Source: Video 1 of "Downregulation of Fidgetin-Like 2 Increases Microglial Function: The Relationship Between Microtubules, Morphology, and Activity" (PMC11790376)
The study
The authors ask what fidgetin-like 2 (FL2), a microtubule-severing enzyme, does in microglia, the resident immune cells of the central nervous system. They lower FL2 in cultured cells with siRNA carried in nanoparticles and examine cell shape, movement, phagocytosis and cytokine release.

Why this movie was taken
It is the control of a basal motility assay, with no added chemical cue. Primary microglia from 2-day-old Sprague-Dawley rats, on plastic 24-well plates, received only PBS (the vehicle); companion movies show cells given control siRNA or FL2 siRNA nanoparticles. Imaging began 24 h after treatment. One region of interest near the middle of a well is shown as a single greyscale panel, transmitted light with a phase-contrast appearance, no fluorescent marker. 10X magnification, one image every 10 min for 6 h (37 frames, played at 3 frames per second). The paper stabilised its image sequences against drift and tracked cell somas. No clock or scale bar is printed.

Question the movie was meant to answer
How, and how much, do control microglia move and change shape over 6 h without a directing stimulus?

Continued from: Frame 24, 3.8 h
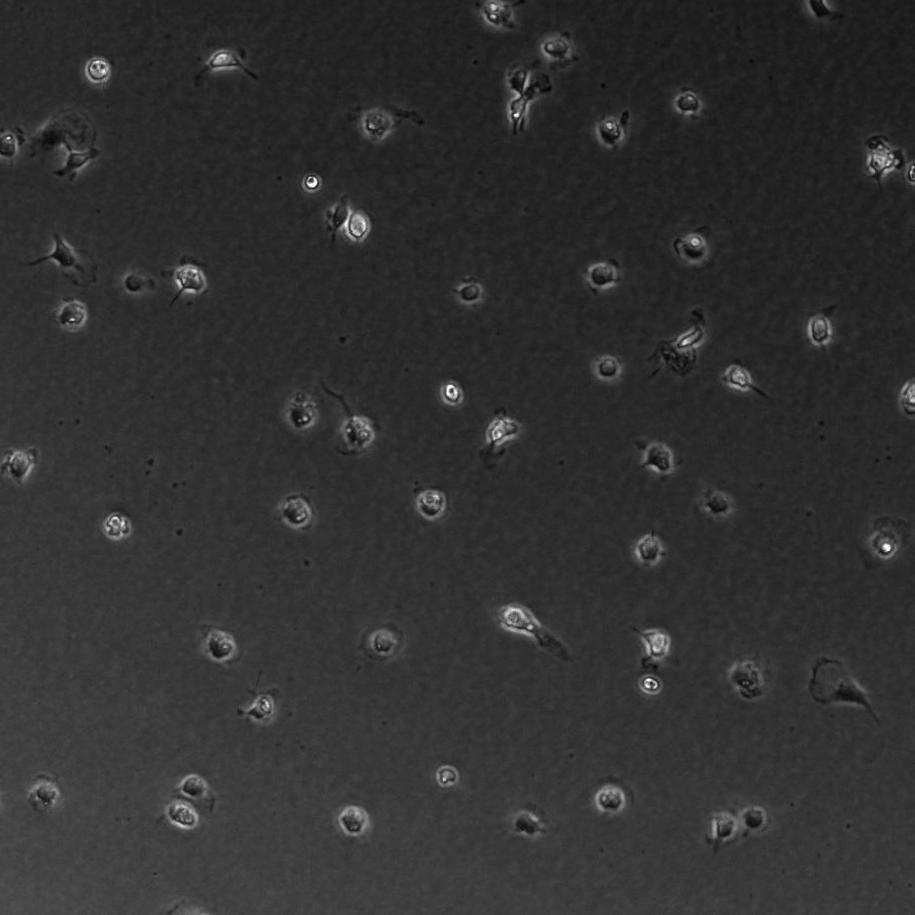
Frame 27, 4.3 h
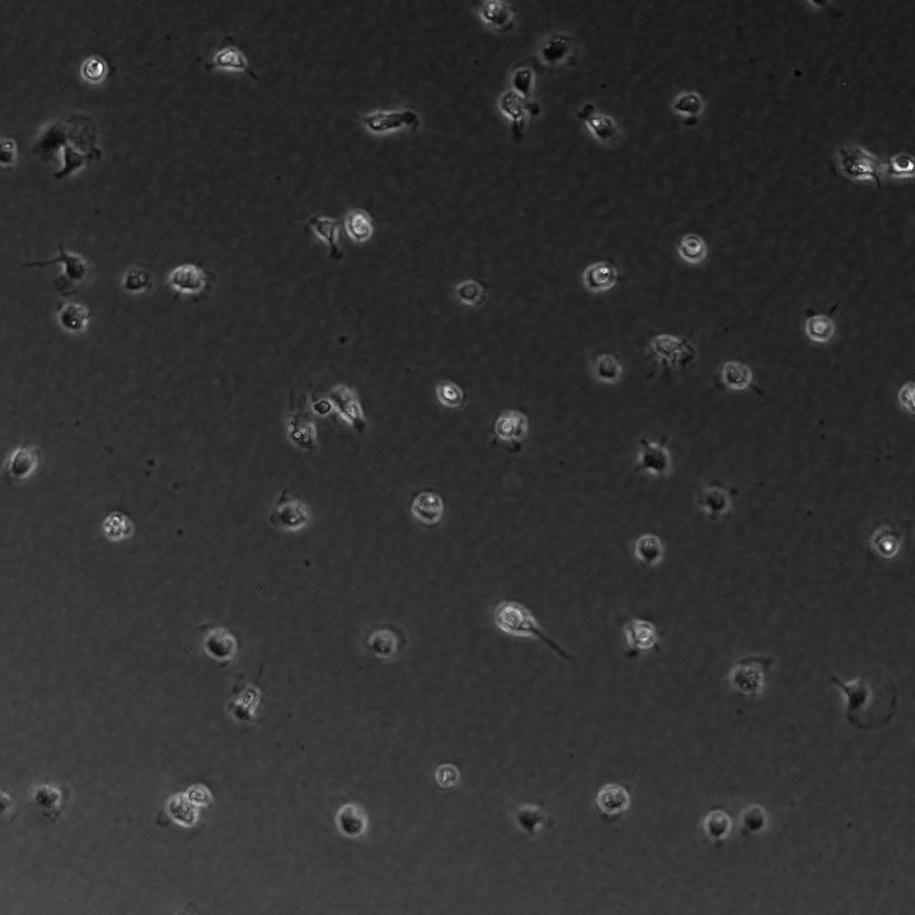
The microglia now reverse along their own tails, so a trailing process can become the new front. The lower-right cell advances more than another body length behind its broad front by 4.0 h, narrows into a front-less spindle, then within 10 min slides back along its tail, opening a wide lamella there and leaving a thin process where its front had been. Actin assembly and contractility have probably swapped ends, and such reversals shorten net travel.

The cell with the long attached tail likewise draws its body back toward it, so that attachment was more than slow rear release. The ruffled central cell, stretched for about 20 min, flattens back over its lacy patch, which was therefore still part of the cell.

The compact cell right of the large teardrop shifts half a body length toward a small bright one that vanishes, then moves back; engulfment or detachment would fit. In the lower-left pair, the angular upper cell rounds into a bright body by 4.0 h and is pressed against its neighbour by 4.3 h, possibly dying. The bright body in the top-chain cell fades from view, and its host looks dark and granular again. The large teardrop narrows its process but stays put.

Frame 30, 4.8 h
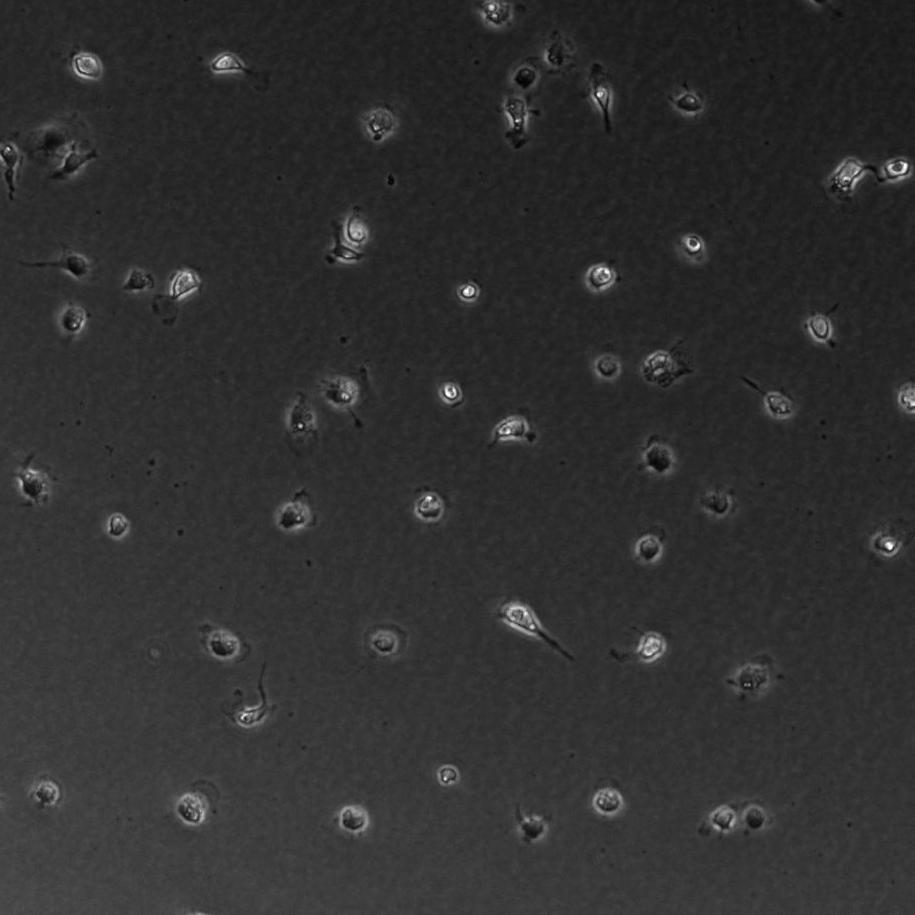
The microglia make several long strides in this interval, and some simply undo earlier ones. The lower-right cell that had reversed along its tail keeps going behind its wide lamella and leaves the field by 4.8 h at the right edge, near where it came in, so its whole excursion cancels out.

A centre-right cell, which had slid away at 2.7 h, fans out the tip of its old tail, then slides more than a body length back along it to its starting place within 20 min, leaving a tail toward the site it has just quit. A top cell extends a lobe, then follows it as a spindle, into new ground. Rear contraction and a traction-bearing front would explain both.

A triangular cell slips around its rounded neighbour, so contact does not necessarily stop movement. In the lower-left pair the rounded partner dwindles to a small bright body and vanishes by 4.7 h, and the remaining cell spreads over its place; engulfment or detachment fits. At mid-left, an isolated cell that has kept one compact, lobed outline for two hours dims and shrinks by about a fifth, so it was probably dying in place. Two bright bodies in the central-left pair last only one frame, favouring loose cells there. The large teardrop stays put.

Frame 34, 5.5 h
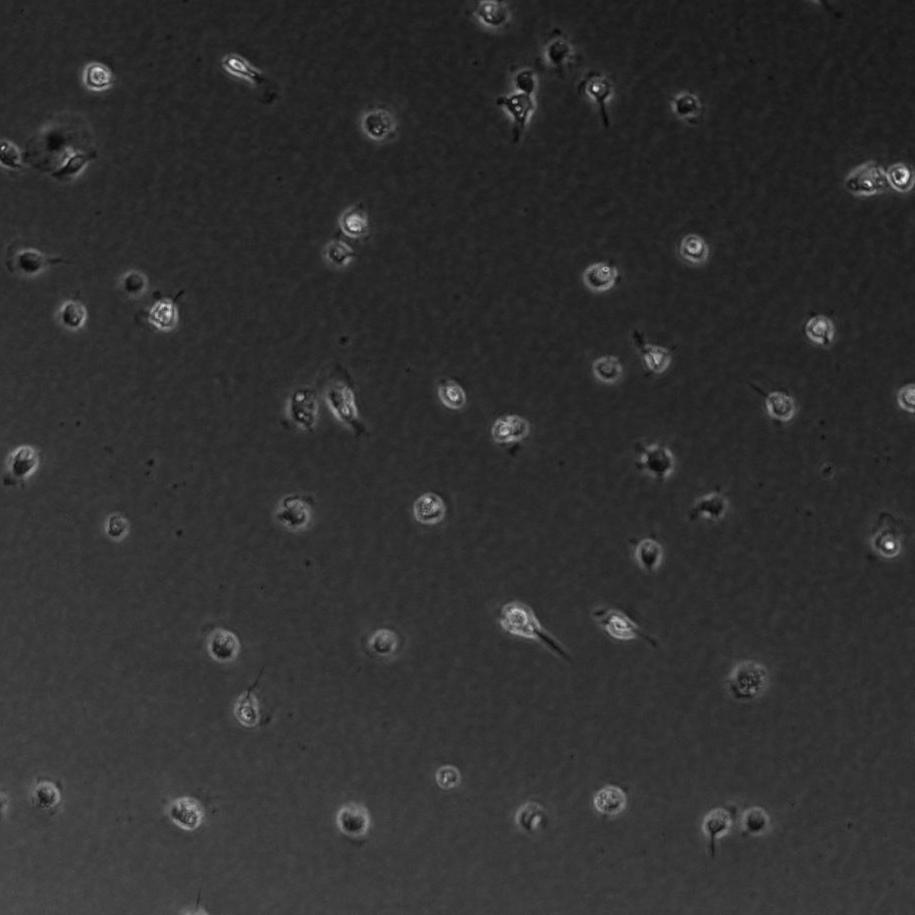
The microglia again advance front first, body second, but only a few travel. At left, the cell with one long process opens a fan at its tip by 5.0 h, then slides its body about a body length into it within 10 min, keeping a tail at its old position. This brings it back close to where it stood before 2.5 h, so the stretched process had kept it linked to old ground. A nearby cell moves into the thin lamella it already had. The compact cell right of the large teardrop withdraws its leftward process, pushes out a new one, and follows it as a spindle. These sequences fit actin-driven protrusion followed by contractile pulling, which probably stalls when the tail stays attached.

The ruffled central cell pulls in its lacy margin within 10 min, elongates, then sends a process another way, so rapid shape change still yields little displacement. The large teardrop stays put.

An isolated microglial cell in the upper centre, compact and unusually bright since 4.5 h, is gone by 5.0 h with no neighbour close enough to engulf it, and two loose cells last one frame near the lower left. Detachment, perhaps of dying cells, therefore explains at least some disappearances.

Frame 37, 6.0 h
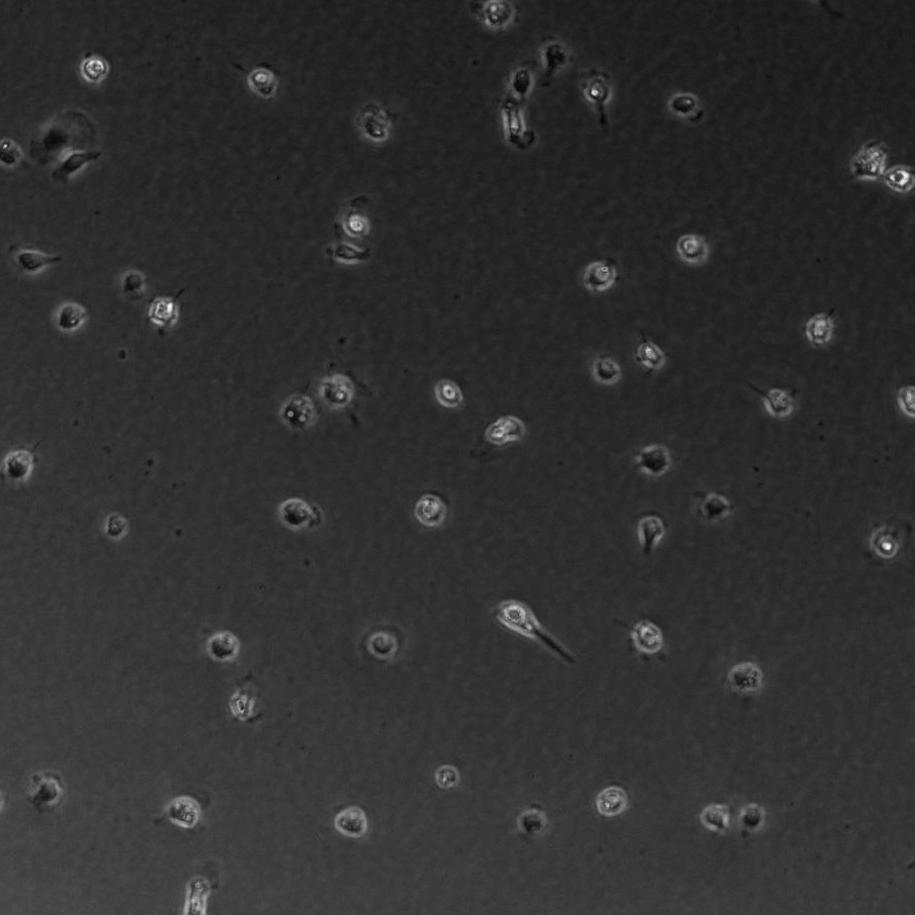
The microglia end the movie as they behaved throughout, with frequent protrusion and only occasional travel, and two strides now run backward. The cell right of the large teardrop reverses the run noted earlier: its body stays near the teardrop while the tip of its trailing process fans out by 5.8 h, then it slides most of a body length back into that fan within 10 min and rounds up. The top-left spindle likewise draws its body into its dark process, back to about where it stood at 2.0 h, leaving a thin tail. A lasting tail can therefore serve as the next front. At the bottom edge, a cell enters the field behind a broad process, again front first.

Most protrusions fail. A cell in the central-left pair throws out a long, looped process within 10 min and retracts it in the next, and a cell near the centre does the same with several arms. These were probably exploratory extensions without enough grip to pull the body. One upper spindle swings around its neighbour instead of leaving it.

The large teardrop has stayed polarised and essentially in place for 6 h. Normal-FL2 microglia can therefore be elongated without migrating, so shape and displacement need separate measurement in the siRNA movies.

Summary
Microglia on plastic crawl by coupling actin-driven protrusion to actomyosin contraction. Here protrusion was frequent and travel rare. From the first 20 min most cells changed outline faster than their somas moved. Cells that travelled usually fanned out one process, then slid the body into it within 10 to 20 min and paused with a tail behind. The right-hand spindle cell did this once, between 1.5 and 1.8 h, then stayed there to 6 h; a different thin-tailed cell nearby did it at 2.7 h and went back at 4.7 h.

Polarity was labile. One lower-right cell flattened into a disc by 3.0 h, broke symmetry by 3.8 h, reversed along its tail at 4.3 h and left by 4.8 h near where it had entered. Some round cells polarised and moved. Others condensed, brightened and vanished, and one at mid-left froze in outline and shrank, so roundness alone does not separate resting from dying cells. A large teardrop cell stayed elongated in place for 6 h. Some contacts ended with one cell fewer, but isolated cells vanished too, so engulfment was likely in places and never certain.

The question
The movie answers this partly. Control microglia remodel continually but move in short, unsynchronised bursts, with no obvious common direction. Across about 45 cells followed for most of the movie, the typical soma never went more than about half a body length from its start. The quickest steps covered about a body length in 10 min, and most cells that travelled further came back, so net displacement understates movement. The right-hand spindle cell and a top cell that moved at 4.7 to 5.0 h are clear exceptions that stayed at new sites. Shape change without travel is clearest in the ruffled central cell for most of the first 3 h, and a polarised shape without travel in the large teardrop.

Absolute speed needs a scale, and 10 min sampling misses fast steps. This control alone says nothing about what FL2 does.

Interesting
1. At least seven microglia return to earlier sites, several along a tail that stayed in place: the lower-right spindle (0.7 h), a left-pair cell (3.7 h), a central-left cell (4.3 to 4.5 h), the centre-right thin-tailed cell (4.7 to 4.8 h), the far-left dark cell (5.2 h), the top-left cell (5.7 to 6.0 h) and the cell right of the teardrop (6.0 h). Anchored tails could act as the next front; other motile cells are also known to follow long-lived footprints they leave on the substrate [PMC8257581]. I am confident of the returns, unsure of the cause. Test: cut tails with a laser, compare return frequency with simulated random walks, and image adhesions and membrane by TIRF.

2. The teardrop holds its polarity for 6 h without travelling. Stable microtubules or firm adhesion might hold it, or it may be a distinct cell state. The behaviour is clear, but it is one cell. Test: image live microtubules and actin, apply low-dose nocodazole, and stain for identity markers.

3. Some microglia may be clearing others. An upper-right cell covers a bright neighbour at 1.0 h and still holds a bright inclusion at 6 h; a bright body in a top-chain cell appears at 3.0 h and fades by about 4.2 h, as digestion could produce; and rounded partners disappear beside a left cell (1.7 h) and a lower-left cell (4.7 h). Confidence is moderate for the upper-right cell and low for the rest, since detachment or vacuoles could mimic uptake. Test: label membranes, add annexin V and a pH-sensitive cargo dye, and image every minute.

